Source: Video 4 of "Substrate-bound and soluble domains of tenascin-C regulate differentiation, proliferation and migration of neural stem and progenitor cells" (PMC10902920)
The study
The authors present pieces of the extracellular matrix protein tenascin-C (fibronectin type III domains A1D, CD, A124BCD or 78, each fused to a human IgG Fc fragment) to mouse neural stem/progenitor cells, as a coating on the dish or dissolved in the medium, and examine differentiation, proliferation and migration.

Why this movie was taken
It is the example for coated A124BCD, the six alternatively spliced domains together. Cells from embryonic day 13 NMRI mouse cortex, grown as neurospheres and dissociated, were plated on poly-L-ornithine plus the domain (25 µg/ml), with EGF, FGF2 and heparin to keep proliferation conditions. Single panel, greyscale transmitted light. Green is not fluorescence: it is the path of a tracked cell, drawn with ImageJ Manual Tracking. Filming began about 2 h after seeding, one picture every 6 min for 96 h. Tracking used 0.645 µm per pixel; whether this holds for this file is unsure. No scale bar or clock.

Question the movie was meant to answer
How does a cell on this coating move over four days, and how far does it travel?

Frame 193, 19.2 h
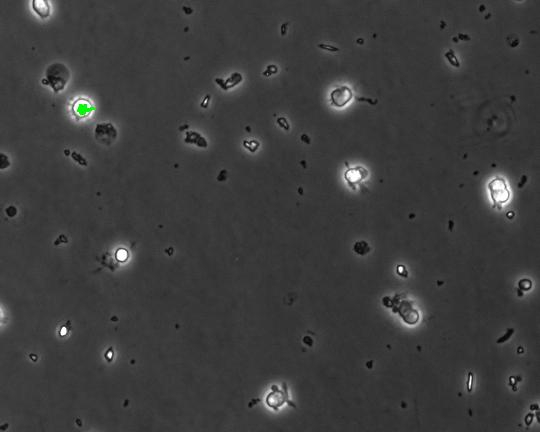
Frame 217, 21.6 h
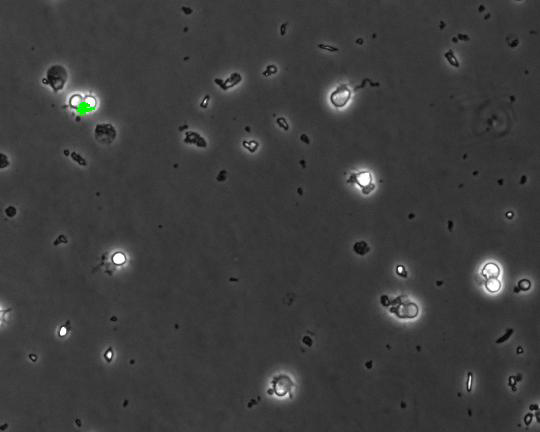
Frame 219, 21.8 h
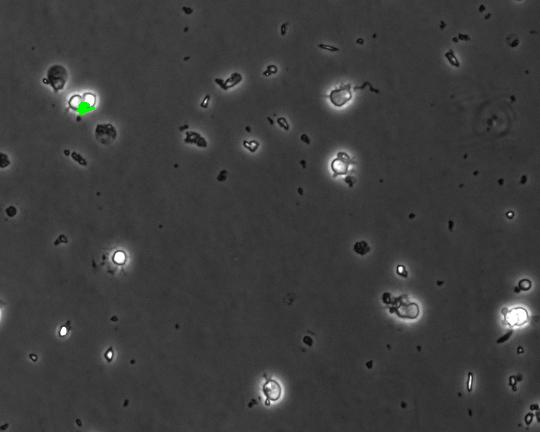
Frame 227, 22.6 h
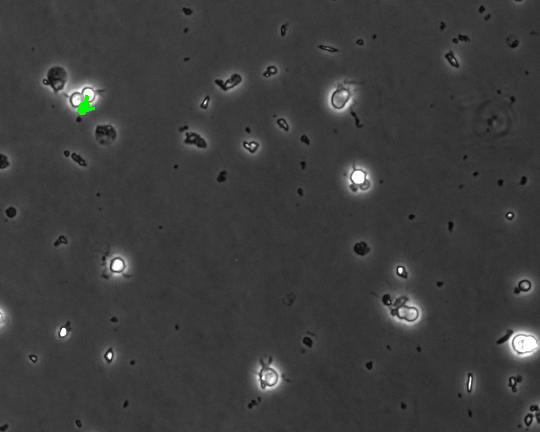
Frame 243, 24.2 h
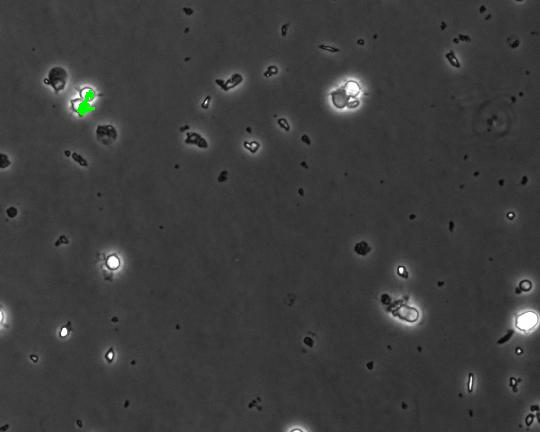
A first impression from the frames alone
The central cell jumps about a body width and is back at nearly the same spot one picture later. Seen: the cell sits at almost the same place at 19.2, 21.6, 21.9 and 22.6 h, but at 21.8 h it lies about one body width away, up and to the left, while debris holds still. The return takes about one 6-minute interval. The notes read this cell as loosely rolling, but a free roller has no reason to return to its start. Inference: an elastic or floppy tether (retraction fibre, sticky DNA, dead-partner fragment stuck to the coating) may give it a home point, with the body swinging or being pulled back. Its later long move to the upper-right cell would then be tether failure or release.

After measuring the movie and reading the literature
A loosely held cell swings around one foot
One rounded neural progenitor that seems to jump away and come back is held at one spot by a dark attached clump, about which its body shifts for some three hours before it leaves and joins a neighbour.

This is one cell in one movie; of its two stays, one passes the strict test for a fixed foot, and none of four other movies gave a verified match. The foot could not be stained or cut, and only every second picture was available.

The jump is real. Between 21.6 and 22.0 h the rounded central cell moves 29 px (about 19 µm) up and left and comes back 25 px, while debris holds within 1.4 px. From about 20.0 to 23.4 h the body makes repeated excursions, 12-min steps tend to reverse (-0.45), and squared displacement only doubles while the time lag grows tenfold. Reversal is weaker in other windows and segmentations, down to -0.01.

In close-ups a dark clump at the cell's edge stays near one place on the dish while the bright body lies at its upper left, above it or to its right. With two fixed specks masked, the clump falls in one 5-px disc in 11 of 18 frames; shuffled body-to-clump vectors never exceeded 9 in 20,000 trials. The body manages 5 of 18. So the foot, not the body, has the home position. The tether idea is right in kind, but elastic pull-back is not shown: the body spreads along an arc, as a loose hinge would allow.

An earlier stay at 13-16 h, 35-40 px away, looks similar and passes a permissive occupancy test, but fails the strict one (7 of 16, p = 0.11). I do not count it. After 23.4 h the cell leaves, and by 24.2 h it is on the upper cell. No stump is visible, which suggests, without proving, that the foot came off the dish. What it is made of and what drives the swing are untested, apart from one comparison with a neighbour's tail that found no shared motion.

The four other movies included the uncoated control and soluble A124BCD, but the scan was insensitive. Nothing ties the behaviour to the coating.

The paper measures path per day by manual tracking and, in the parts read and in Figs 10 and 11, does not mention tethered swinging. A caution follows for this cell: its summed path is about 126 µm in 3.4 h, about 37 µm/h, yet it ends 9 µm from its start; the paper gives 17 µm/h for its fastest coated group. Whether such cells affect the averages is unknown.

Oscillation of neural stem cells held by filopodia and weak adhesion on tenascin-C are already described. What is left is a single example, on a dish and over hours. A fresh test would track foot and body separately at short intervals, with a membrane stain, on coated and control dishes.

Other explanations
1. Registration or stage error: excluded; debris moves within 1.4 px. <1%.
2. Free rolling or ordinary random walk that happened to return: about 8%. For: windows chosen afterwards, slow drift in MSD, weaker reversal in other windows. Against: the clump held in place and negative step correlation.
3. Active crawling back and forth with no fixed hinge: about 10%. For: transient processes and lobes. Against: one clump position persists through large body moves. Active force could still drive a hinged swing; that is open.
4. Swing driven by medium movement shared across the field: not supported by the one test made. The neighbouring upper cell's floppy tail does not move with the body (vector r = 0.08, permutation interval -0.24 to 0.24, n = 21; step size r = -0.14). One tail is a poor flow probe; local flow stays possible.
5. The fixed speck at (173,345) is the anchor: unlikely. It is there with no cell over it, about 9 px from the measured anchor; it may add grip.
6. Sticky extracellular DNA: untestable in phase contrast.

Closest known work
Nearest opened: PMC3367915 (passages): neural stem cells joined by filopodia show oscillating separation, and one trapped cell rotates on brief filopodial attachment. Same: a neural stem cell held by a small contact, body moving about it. Differs: cell-cell contact, seconds, optical trap. Left as new: the same kind of motion about a foot on a dish, over hours, in one cell.
PMC9013340 (passages; same laboratory): adult neural stem/progenitor cells on tenascin-C show reduced adhesion and clustering; anti-adhesion is said to be stronger in embryonic progenitors (unpublished). Same: weak adhesion on tenascin-C. Differs: no single-foot swinging in the passages read.
PMC7010256 (passages): leukaemia cell polarity and uropods; no anchored swinging in the passages read.
PMC5491521 (not opened, abstract only): bacteria on reversible tethers show confined motion.
PMC3656870 (not opened, abstract only): monocyte arrest on single membrane tethers.

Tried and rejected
The first clump tracker was fooled by two fixed specks; for frames 201-235 it already gave 8 of 18 within 4 px against a permutation maximum of 7, and for 133-167 it gave 5 of 18 (p = 0.03) with clump scatter (10.3 px) above body scatter (5.9 px). Masking the specks strengthened the later stay and left the earlier one not significant. The tracker still picks a wrong mark in some frames (e.g. 221, 223, 227, 235). The occupancy test for frames 169-199, between the stays, was no better than its null (0.125 against 0.125), as expected for a cell on the move. All-cell reversal scans found no verified second case; the one strong hit was debris flapping beside a still body. The shared-flow test found nothing. A residue at the anchor after departure was sought and not found.

